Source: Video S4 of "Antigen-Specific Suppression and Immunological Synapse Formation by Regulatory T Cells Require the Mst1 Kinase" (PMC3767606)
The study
The authors compare Treg cells from normal mice and mice lacking Mst1, testing how they suppress other T cells and how they behave with antigen-presenting dendritic cells (DCs).

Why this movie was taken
It shows the normal (Mst1+/+) situation in lymph node tissue. DCs grown from mouse bone marrow, stimulated with LPS and loaded with OVA peptide (green, CFSE dye), were injected under the skin of a mouse. A day later a draining lymph node was cut open, and OT-II T cells, whose receptor recognises this peptide, were put on the cut surface for 30 min before imaging: naïve T cells (blue, CMAC dye) and wild-type Treg cells (red, CMTMR dye). The dyes only mark cell identity; they do not report activity. Single panel, two-photon microscopy, z-stacks with 2.5 µm steps, about 20 s apart for about 20 min; clock at top right (h:min:s). Scale bar 25 µm.

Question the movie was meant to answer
How do naïve T cells and Treg cells each move and contact antigen-loaded DCs in lymph node tissue?

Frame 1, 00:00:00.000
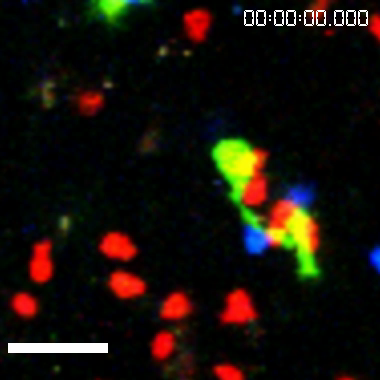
A lymph node slice here stages a three-way meeting: antigen-loaded dendritic cells (DCs), naïve OT-II T cells, and OT-II Treg cells. LPS-matured DCs normally present peptide on MHC class II and extend processes that widen the surface T cells can scan. T cells crawl through the node, and when their receptor recognises peptide they slow down and arrest; with similar peptide-loaded DCs, a share of the stable naïve OT-II contacts depended on DC ICAM-1, the partner of LFA-1 [PMC6682365]. In other work, Treg cells can strip costimulatory ligands from antigen-presenting cells through CTLA-4 [PMC9477731], and Mst1 supports LFA-1 adhesion downstream of Rap1 [PMC5376635]. This movie sets the normal baseline: how each T cell type moves and how long it stays on DCs.

After 30 min on the tissue, contacts already exist. Two DCs, or possibly one with a long process, carry about four Treg cells pressed along body and processes, with two naïve cells at the edges of the same cluster; another DC sits at the field edge. Where DC and Treg dyes coincide, the cells are closely apposed or stacked in depth, so overlap alone does not prove a synapse. About a dozen Treg cells lie free of any visible DC; several are elongated or wedge-shaped, which suggests crawling, though one frame cannot show motion. Treg cells outnumber naïve cells here, so raw contact counts cannot show preference.

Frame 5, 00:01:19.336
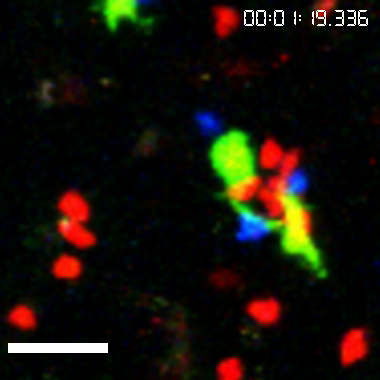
Treg cells are splitting into two behaviours: those off DCs crawl, while most at the cluster stay close to it. Three neighbouring free Treg cells each cover roughly 10–16 µm in 79 s (about 8–12 µm/min), stretching and then rounding up. That suggests amoeboid crawling driven by actin and myosin, and since the DC bodies barely shift, tissue drift cannot explain it. Two of them meet, possibly because they share a path along unlabelled stromal fibres. Other free Treg cells move less, so motility varies.

At the cluster, contact is dynamic. One Treg cell slides across the DC's neck, while another separates from the DC body in this view. A further Treg cell overlaps the naïve cell at the lower DC's upper end for about 40 s, by contact or stacking in depth, then probably slides off to lie beside the separated one, leaving the naïve cell in place. The naïve cell on the process reshapes but shifts only about 3 µm, consistent with adhesion, probably antigen-driven. Another naïve cell, barely visible at the start, comes into view at the upper DC's far end. DCs keep remodelling their processes, which probably exposes fresh surface to T cells.

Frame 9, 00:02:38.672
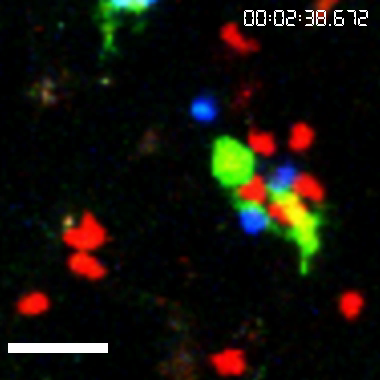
Contacts at the cluster are being sorted into sustained and transient ones, in both T cell types. The naïve cell on the DC process stays put and rounds up, and a second naïve cell shifts about 3–4 µm yet remains against the lower DC's upper end. The third, at the upper DC's far end, pulls clear of the visible body as that DC rounds, so its contact was probably brief, unless a fine process still bridges the gap.

Treg cells keep rearranging on the same DCs. One leaves the group at about 13 µm/min for 40 s, then pauses nearby, while another slips against the upper DC's shoulder. The Treg cell on the lower DC's outer flank slides up the membrane and off its end, coming to rest beside the second naïve cell. Others stay apposed to the neck and lower DC, consistent with reversible adhesion that allows scanning.

Off the DCs, one Treg cell crawls about 11 µm, another leaves the imaged depth, and three crowd together without a visible DC. At the field edge, another DC lengthens a process while a naïve cell comes to overlap its body, possibly a new contact.

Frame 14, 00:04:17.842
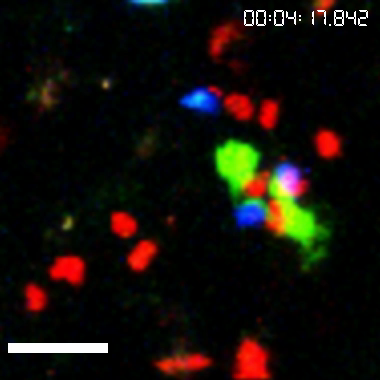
Treg scanning of the DCs goes on with fast turnover, while two naïve cells hold their contacts. The Treg cell at the upper DC's shoulder lets go within about 40 s and ends 6–7 µm away, so its contact was transient. Another travels about 16 µm toward this area, and the Treg trio without a DC disperses, one member covering about 14 µm, so that crowd was no stable aggregate.

The Treg cells at the neck and on the lower DC barely shift, as do the naïve cells on the process and at the lower DC's upper end, probably held by peptide recognition and integrin adhesion. A Treg cell slides over the latter without displacing it: they may share one DC site or only be stacked in depth.

The detached naïve cell tapers, suggesting polarisation, but hardly advances. The lower DC's thin process becomes a broader, lacy veil. The field-edge DC's process disappears as the cell retracts or leaves view, so the possible contact there remains unresolved.

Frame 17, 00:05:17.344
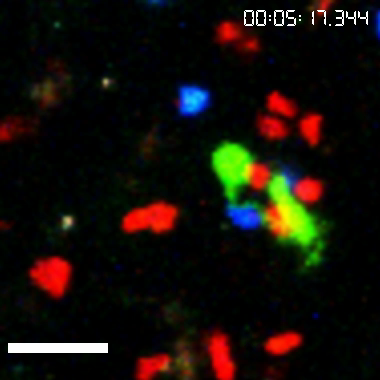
Treg cells keep exploring the DC surface while fewer naïve contacts can now be called stable. The Treg cell that lay over the naïve cell at the lower DC's upper end separates from it within about 40 s, ending an overlap of a little over 1.5 min. That naïve cell fades to a sliver, probably shifting out of the imaged depth, so whether it still adheres is now uncertain. The Treg cell at the neck slides 2–3 µm onto the upper DC's flank without letting go, consistent with integrin contacts renewed as it moves; it has been in continuous view against these DCs since the start, so a Treg contact too can last. The naïve cell on the process shifts only 1–2 µm, with DC membrane still along its edge. The Treg cell on the lower DC also stays.

Off the DCs, Treg cells crawl at up to roughly 10 µm/min and meet: two pairs come together, while another pair at the field edge separates, so these meetings need no visible DC. The detached naïve cell loses its taper and barely advances, so its earlier polarisation did not lead to crawling.

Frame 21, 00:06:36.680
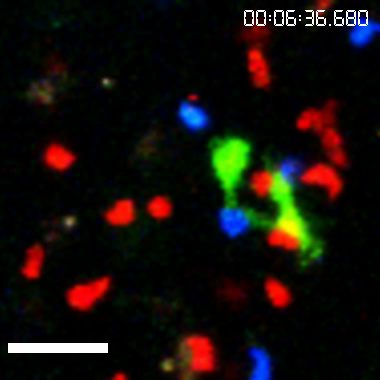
The DC contacts hold while Treg cells reposition on them. The naïve cell on the process rounds up and shifts about 3 µm, and now appears to sit where thin processes from both DCs meet, consistent with sustained adhesion. The naïve cell that had faded to a sliver is clear again at the lower DC's upper end, so it had probably only shifted in depth, and that contact may be lasting.

The Treg cell between the DCs moves from the upper DC's flank to the lower DC's upper end, while the one on the lower DC slides about 5 µm to its underside, mostly in the last 40 s, without letting go. Another Treg cell briefly returns beside the second naïve cell, then curls away.

Off the DCs, both Treg pairs separate, so those meetings were brief. One Treg cell crawls about 13 µm toward the lower DC; another advances, then turns back. Two naïve cells enter at the field edges, one elongated, suggesting that naïve cells off DCs can crawl too.

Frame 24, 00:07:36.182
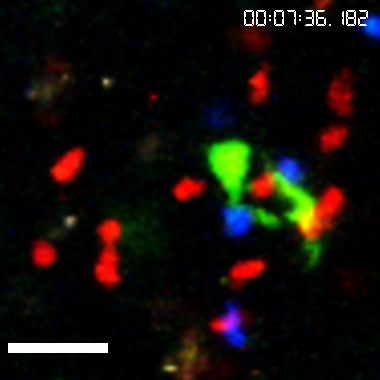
The lower DC gains a Treg contact while both naïve contacts hold. The Treg cell that had curled away moves back about 6 µm, and the lower DC bows sideways until the two touch, so both partners appear to close the gap. The Treg cell underneath shifts 6–7 µm with the bending DC, staying attached and partly carried by it. The Treg cell between the DCs barely moves and may bridge both through a fine process from the upper DC's neck.

As the lower DC bends, its visible link to the process beside the first naïve cell breaks, yet that cell stays put, so it may be held mainly by the upper DC.

Off the DCs, the elongated naïve cell crawls about 11 µm, confirming naïve motility, and overlaps a Treg cell, through contact or stacking in depth. Two Treg cells pair beside a faint CFSE haze, so a DC outside the imaged depth may be near. The detached naïve cell drifts about 6 µm, then fades, probably leaving the imaged depth.

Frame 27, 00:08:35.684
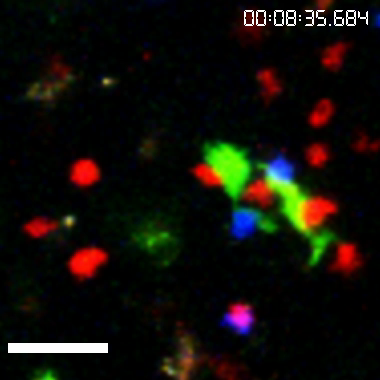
A Treg cell newly engages the upper DC: it crawls about 6 µm from nearby, meets the DC's flank within 40 s, then overlaps it as the DC body leans and ruffles on that side. Both naïve contacts persist. The first naïve cell barely shifts although the upper DC's neck thins to a thread, so a fine tether or the DC fragment beside it may suffice to hold it.

On the lower DC, the two Treg cells become indistinguishable, probably stacked or with one out of depth. A third comes into the imaged depth near its tail, where the DC process spreads.

Off visible DCs, the naïve cell's first Treg partner disappears within 20 s. Another Treg cell crawls about 11 µm onto the naïve cell, showing that such encounters can recur without a visible DC. The CFSE haze resolves into fine strands, supporting a DC entering the imaged depth, yet the neighbouring Treg pair shifts away from it, so there is no sign of attraction.

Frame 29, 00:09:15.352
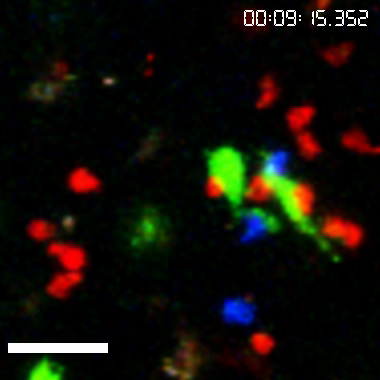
The cluster's contacts persist as Treg cells move across DC surfaces and the DCs reshape around them. The Treg cell that newly engaged the upper DC slides about 3 µm along its flank toward the neck, so it stays for scanning. The upper DC's neck thickens and now arcs over the first naïve cell into what looked like a detached fragment, supporting the guess that this DC holds that cell. The second naïve cell keeps its overlap with the lower DC's upper end.

On the lower DC, one Treg cell flattens against the flank. Near the tail, a two-lobed Treg profile appears, either the formerly hidden partner joining the third cell or one cell stretching. The spread tail meanwhile narrows into a thin, beaded process.

Off DCs, the naïve cell elongates toward its departing Treg partner, then rounds up as that cell crawls away about 9 µm, so this meeting was brief. Two Treg cells converge elsewhere, while another profile resolves into two, probably previously stacked cells.

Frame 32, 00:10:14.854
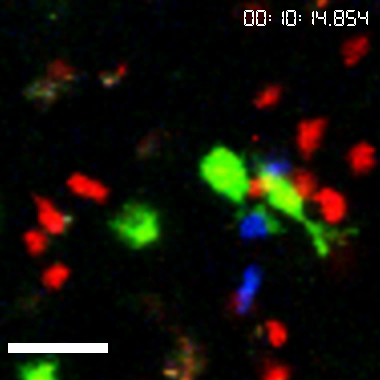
The contacts diverge: the first naïve cell stays anchored, while Treg cells loosen from DCs. The Treg cell on the upper DC's free flank disappears within 20 s as that DC rounds up; it may have detached or slipped behind the body. Near the lower DC's tail, the two-lobed Treg profile becomes one compact cell, favouring one stretched cell over two. It touches the process, then moves about 5 µm away within 20 s, and side branches show there. Another Treg cell remains wedged between the DCs, a sustained contact. The second naïve cell dims but keeps overlapping its DC.

Below the cluster, the rounded naïve cell extends a thin protrusion, then its body follows about 6 µm toward the DCs, as in protrusion-led crawling; attraction is unproven. The CFSE haze is now clearly a DC body without visible T-cell contacts. Nearby, one Treg cell crawls about 11 µm past another, again a brief meeting.

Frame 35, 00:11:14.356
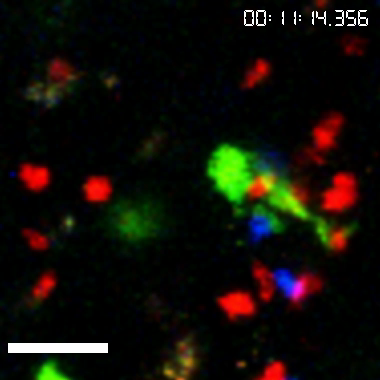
The naïve cell below the cluster aborts its approach to the first naïve cell's site and becomes engaged with Treg cells instead. It advances about 7 µm in 40 s, then pulls in its leading tip and swings sideways by about 4 µm beneath the lower DC. One Treg cell crawls about 13 µm past its rear flank, and another, arriving from the side of the DC's tail, overlaps its opposite end. Contact or stacking in depth could explain that overlap; with no DC visible there, antigen presentation need not hold them together.

At the cluster, the first naïve cell and upper DC shift the same way by about 1.5 µm while nearby debris stays put, consistent with physical attachment, though so small a shift cannot prove it. The Treg cell between the DCs also holds. The second naïve cell fades, leaving its contact uncertain again, and the flank Treg cell dims to a sliver, probably moving deeper as the lower DC narrows.

The Treg cell that left the DC tail briefly extends back toward it, then probably joins another Treg cell. Within 20 s a Treg profile fills the tail's fork, probably arriving from depth. The lone DC blurs and fades, probably shifting in depth.

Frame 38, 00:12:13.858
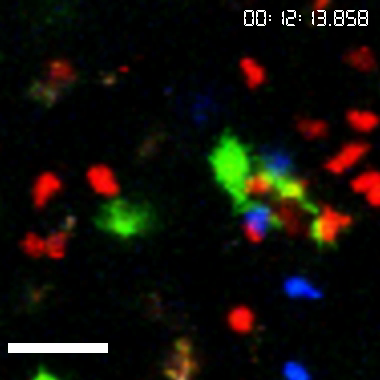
The two Treg cells that met the naïve cell below the cluster leave it and move up to the DCs, showing how quickly Treg cells can switch from a T cell neighbour to a DC site. One crawls about 12 µm and ends overlapping the first naïve cell, so both may share that site or be stacked in depth. The other elongates toward the lower DC and then disappears, while a dim Treg profile shows about 10 µm farther on within 20 s; either it made a short burst at about 30 µm/min while going deeper, or this is another cell coming from depth. The naïve cell they left shifts only about 3 µm.

The upper DC tapers into a process reaching the first naïve cell, consistent with it holding that cell. The second naïve cell brightens in place, so its contact probably persisted. At the lower DC's tail, membrane cups the Treg cell, which spreads and stays for now.

Beside the cluster, a Treg cell sends out a thin protrusion, then its body follows it away from the DCs. A naïve cell returns faintly from depth beyond the upper DC's free end, close to where the detached one faded, so it is probably the same cell. The lone DC sharpens again, and a Treg cell now borders it, possibly touching.

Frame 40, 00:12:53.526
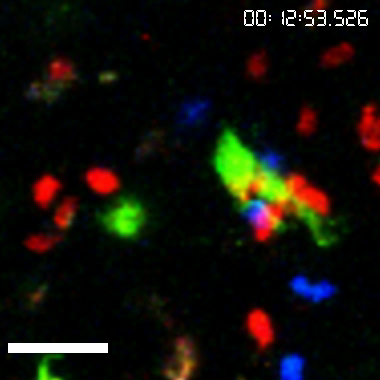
The Treg cell at the lower DC's tail exchanges its site for one higher on the same DC, showing scanning by crawling along DC membrane. It first stretches along the process, then its body slides about 7 µm to the flank beside another Treg cell. The vacated tail is left thin and frayed.

The upper DC leans toward the lower one, narrowing the gap around the Treg cell between them. Both naïve contacts persist: the first naïve cell barely shifts, still edged by DC membrane. The Treg cell that had dimmed beside the lower DC, or another from depth, brightens there, so that naïve cell now has Treg profiles on two sides, by contact or stacking.

Below the cluster, the free naïve cell lengthens a protrusion away from the DCs, then becomes two-lobed as its contents apparently flow forward, consistent with amoeboid crawling. Beyond the upper DC, the faint naïve cell brightens as it nears the imaged depth.

The lone DC rounds up and its Treg neighbour barely moves, so adhesion there remains unproven. The nearby Treg pair separates, one member crawling about 8 µm.

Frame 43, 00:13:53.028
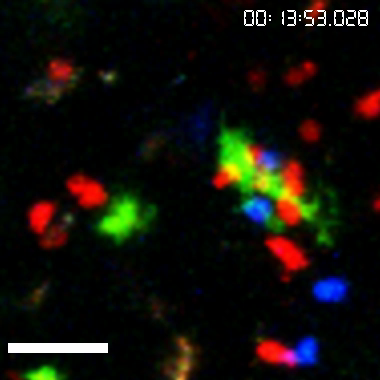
The first naïve cell outlasts its Treg neighbour. The Treg cell overlapping it stays put for 20 s, then peels off within the next 20 s, stretches and ends about 8 µm away. The naïve cell barely shifts and DC membrane still lines it, so it does not depend on that Treg cell for its place. The second naïve contact also persists.

Treg cells keep redistributing on the DCs. The Treg signal from between the two DCs spreads over or under the upper DC's lower body within 20 s, then resolves into profiles on both sides of that DC with a fainter one still between them. The long-held Treg cell may have slid along the upper DC among newly arrived cells, but it can no longer be followed as one cell. Another slides about 5 µm up the lower DC's flank, while one holds nearer the tail, which spreads back into a lacy veil.

Below, the two-lobed naïve cell draws its rear into the leading lobe, supporting amoeboid crawling, then nearly stops. Another naïve cell and a Treg cell converge until they overlap, with no DC visible. The lone DC ruffles as two Treg cells apparently merge into one profile near it; adhesion there remains unproven.

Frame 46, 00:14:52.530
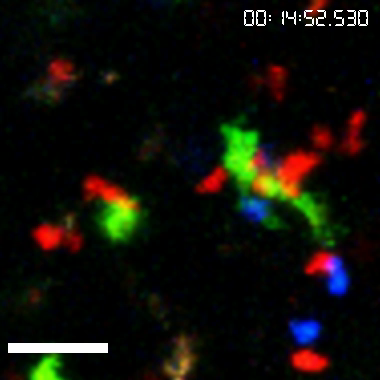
Treg cells move between DC contacts and naïve neighbours, while the first naïve cell stays held. The Treg cell that left that naïve cell crawls about 8 µm further and meets the free naïve cell below, which meanwhile sends out a protrusion and lengthens toward the lower DC's tail. Their overlap could be contact or stacking in depth. The other naïve–Treg pair pivots around each other and then separates, so that meeting was brief.

The lone DC probably gains a true contact: the Treg profile beside it stretches and slides about 6 µm until it overlaps the DC body.

At the cluster, one Treg cell draws out from the upper DC's free flank while the opposite profile stays, favouring two cells over one stretched across. On the lower DC, the Treg cell near the tail slides about 6 µm up the flank, and the veil narrows to a curved process. The first naïve cell shifts only about 1 µm; the second dims, leaving its contact uncertain.

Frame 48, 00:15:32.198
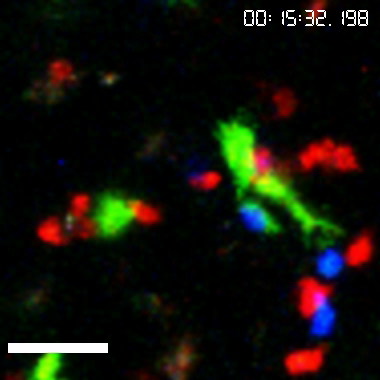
The free naïve cell below the cluster reaches the lower DC's tail and stops there, a possible new antigen contact. It moves about 3 µm until its tip meets the lacy veil, then rounds up beneath it; a fine process could bridge any remaining gap. Its Treg neighbour moves away or out of depth, while another Treg profile brightens beside it. The second free naïve cell advances about 5 µm and overlaps a Treg cell, again by contact or stacking.

At the cluster, the large Treg profile leaves the lower DC's flank within 40 s, drawing into a line with neighbouring Treg cells. The Treg cell at the upper DC's free flank detaches and comes to overlap the dim naïve cell, which has crept past that flank just at the edge of the imaged depth. The first naïve cell shifts about 2 µm but remains lined by DC membrane. The second persists, now overlapping a Treg cell.

At the lone DC, the elongated Treg profile separates into two: one cell stays behind while the other slides across the DC to its opposite side, supporting true surface scanning.

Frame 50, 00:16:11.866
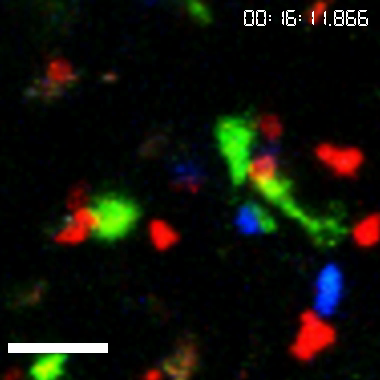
The naïve cell under the lower DC's tail loses its possible antigen contact. It first points a tip at the veil, but 20 s later a gap of about 4 µm separates them, so the DC did not visibly hold it. A second naïve cell had crawled up behind it. Now one elongated naïve profile remains, so the two may be joined end to end, or one has left the imaged depth. Two Treg cells converge beneath them into one broad profile.

Treg cells exchange places at the lone DC: one holds its edge for 20 s, then crawls off, while another stretches against the opposite side. At the cluster, a Treg cell covers about 7 µm to the upper DC's flank, and the Treg cell between the DCs stays.

The second naïve cell dims and shifts about 3 µm from the lower DC, perhaps loosening. The first keeps its DC membrane although the upper DC's visible link to it breaks, so a thread too fine to see, or the membrane piece itself, may hold it.

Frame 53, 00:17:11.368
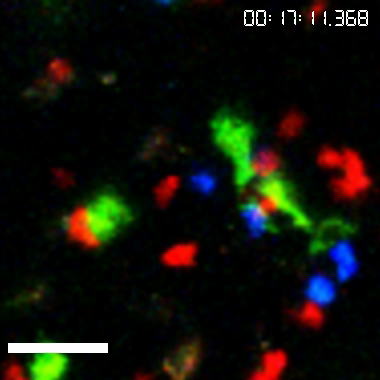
A free naïve cell reaches the lower DC's tail again, making a second possible antigen contact. The elongated naïve profile separates into two cells, so they had been joined end to end or partly stacked; one extends and crawls about 6 µm to the veil, which meanwhile opens into an arch, so both partners may close the gap. The other rounds up with a Treg cell still at its rear, while the second Treg cell there crawls some 8–10 µm away.

In the cluster, the upper DC's thread to the first naïve cell becomes visible again, so that link had probably only thinned or shifted in depth. A Treg cell emerges beneath the lower DC and wedges against this naïve cell without displacing it. The second naïve cell persists, overlapping a Treg cell between the DCs, which weakens my reading of loosening. The Treg cell on the upper DC's flank detaches.

At the lone DC, one Treg cell flattens along the surface, suggesting adhesion, while the other Treg cell there departs. A further DC at the field edge gains a Treg neighbour, which closes to within about 1 µm. Beside the upper DC, the dim naïve cell rises into clear view as its overlapping Treg cell leaves it within 40 s.

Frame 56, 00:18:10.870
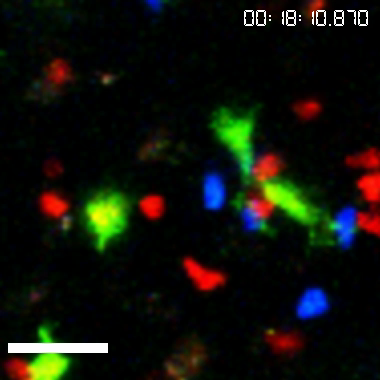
The free naïve cell now engages the lower DC's tail: it speeds up from about 2 µm to 4 µm per 20 s and, from 17:51, overlaps the veil along one side. It is still sliding, so it may be scanning for peptide rather than arrested. The DC meanwhile thickens from body into tail as the arch folds in. A Treg cell arriving at the field edge abuts this naïve cell's opposite side, by contact or stacking. The other free naïve cell stays behind as its Treg partner crawls off about 9 µm.

The first naïve cell holds, still wedged against a Treg cell and lined by DC membrane. The second shrinks to a trace between the Treg cell and the upper DC's neck, probably shifting in depth, so its contact is uncertain again.

At the lone DC, the flattened Treg profile resolves into two: one cell ends clear of the surface within 20 s, so that adhesion was reversible, while the other vanishes into the DC's outline, probably over or under it. Another Treg cell approaches without touching. At the field-edge DC, by contrast, the Treg neighbour closes the gap and stays against the body as that DC sends out a long process, probably a true contact.

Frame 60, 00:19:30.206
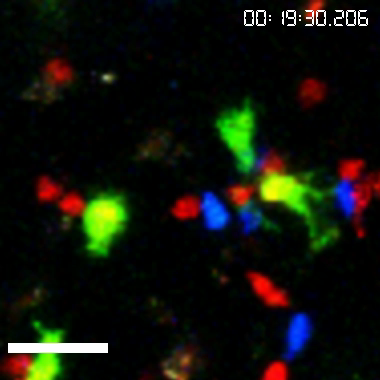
The free naïve cell scans the lower DC's tail without arresting. It slides about 7 µm along it and, in the last 20 s, parts from the tail tip, so its clear contact there lasted about 1.5 min. The DC's veil splits into branches, and a dim one already points at the cell and may touch it. Treg cells still flank the cell.

The first naïve cell stays beside its DC membrane, although the upper DC's thread again disappears. Its Treg neighbour slides about 6 µm away from the lower DC, which contracts into a rounder body. The second naïve cell reappears at the upper DC's neck, so it had probably only shifted in depth.

At the lone DC, the hidden Treg cell emerges within 20 s at the same side, about 4 µm from where it vanished, supporting passage over or under the surface; it then leaves to join its companion. The Treg cell that had been approaching turns away instead and crawls about 9 µm back to the naïve cell that probably it had overlapped earlier, so such pairs can meet twice. The field-edge DC keeps its Treg neighbour throughout.

Below, a naïve cell elongates and meets a Treg cell end to end, while another Treg cell, trailing a uropod-like tail, approaches from behind at about 12 µm/min.

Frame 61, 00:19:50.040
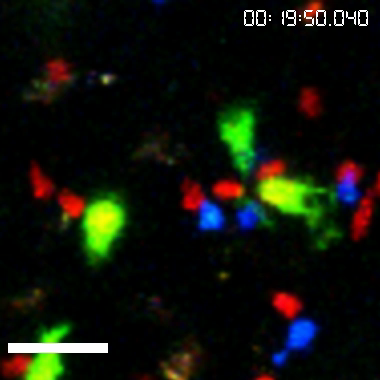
The first naïve cell still holds at the end of about 20 min, shifting under 1 µm beside its DC membrane while its Treg neighbour pulls about 3 µm away. Its stability is consistent with peptide-driven adhesion, although the upper DC's thread remains invisible. The second naïve cell fades to a trace at the upper DC's neck, leaving its contact uncertain, while the Treg cell between the DCs flattens along the lower DC.

The naïve cell that scanned the tail moves about 2 µm and overlaps a Treg cell, by contact or stacking. The DC's branch now reaches almost to it, so renewed touching is possible.

Below, the approaching Treg cell pulls in its rear and meets the naïve cell, suggesting actomyosin contraction. The naïve cell rounds into a body joined by a thin neck to a small lobe, pointing at its departing Treg partner; this may be a uropod or a stretched adhesion.

At the lone DC, one Treg cell stays at the edge while its companion elongates away. The field-edge DC still has its Treg neighbour against it, so wild-type Treg contacts range from brief touches to steady ones.

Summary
Peptide-loaded DCs act as anchoring and scanning sites for naïve T cells and Treg cells, which otherwise crawl through the node. Contacts already existed at 00:00. The first naïve cell stayed within about 8 µm of its starting place for 20 min, always beside DC membrane, consistent with peptide recognition plus integrin adhesion. A second stayed near the same DCs but repeatedly faded, leaving gaps in its contact record. A third parted from the upper DC by about 02:38 and faded; probably the same cell returned from depth (11:54) and crept past that DC. Another scanned the lower DC's tail for about 1.5 min (17:51–19:30), though a dim branch may still touch it.

Most Treg cells turned over faster, sliding along DCs, leaving, and being replaced, as at the lower DC's flank (12:53–15:32) and the lone DC (14:52–19:30). One Treg cell, however, stayed against the two central DCs from 00:00 to at least 12:53, moving from neck to flank to the gap between them. Off DCs, Treg cells averaged roughly 8–13 µm/min when crawling, with 20-s bursts near 20 µm/min; free naïve cells also crawled, with bursts near 16 µm/min. The DCs kept remodelling: the lower one spread veils, then contracted by 19:30.

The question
The movie answers this partly. Both cell types crawl by polarising and drawing in their rear, and both make brief and lasting DC contacts. The longest clear contact is naïve, about 20 min, and 20-min OT-II–DC conjugates are known from similar experiments [PMC6682365]. Many Treg contacts are mobile and reversible, but the Treg cell at the central DCs (about 13 min before neighbours obscure it) and one on a field-edge DC (about 17:11–19:50) show that they can last. Few DCs are seen at length, naïve cells are few, and cells stack or leave the imaged depth, so contact rates and preference cannot be compared. The dyes do not report activation or suppression, and without Mst1-deficient cells no role for Mst1 can be judged from this movie.

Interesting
1. A piece of DC membrane stays with the first naïve cell when its link to the upper DC is invisible (16:11, 19:50). The cell hardly follows the upper DC body's movements, even as that body retreats by several micrometres after 13:13. It could be held by a fine tether, a detached fragment, the edge of another DC, or surrounding tissue. The association is clear; its nature is uncertain. A membrane label, higher-resolution stacks and electron microscopy could distinguish these.

2. Naïve and Treg cells meet repeatedly with no DC visible (08:35, 11:14, 15:32, 19:50), and one pair probably met twice (15:32, 19:30). They may share stromal paths, exchange signals, or simply be crowded or stacked. I am moderately sure that some touch, and unsure of any function. Labelling stroma, comparing meetings with randomised tracks, and using calcium reporters would test this.

3. DCs change shape as T cells arrive: the lower DC bows toward a Treg cell (07:36), and its veil opens as a naïve cell approaches (17:11). DCs may help close gaps, but they also remodel continuously, so confidence is low. Peptide-free DCs and local actin imaging would test whether T cells trigger it.

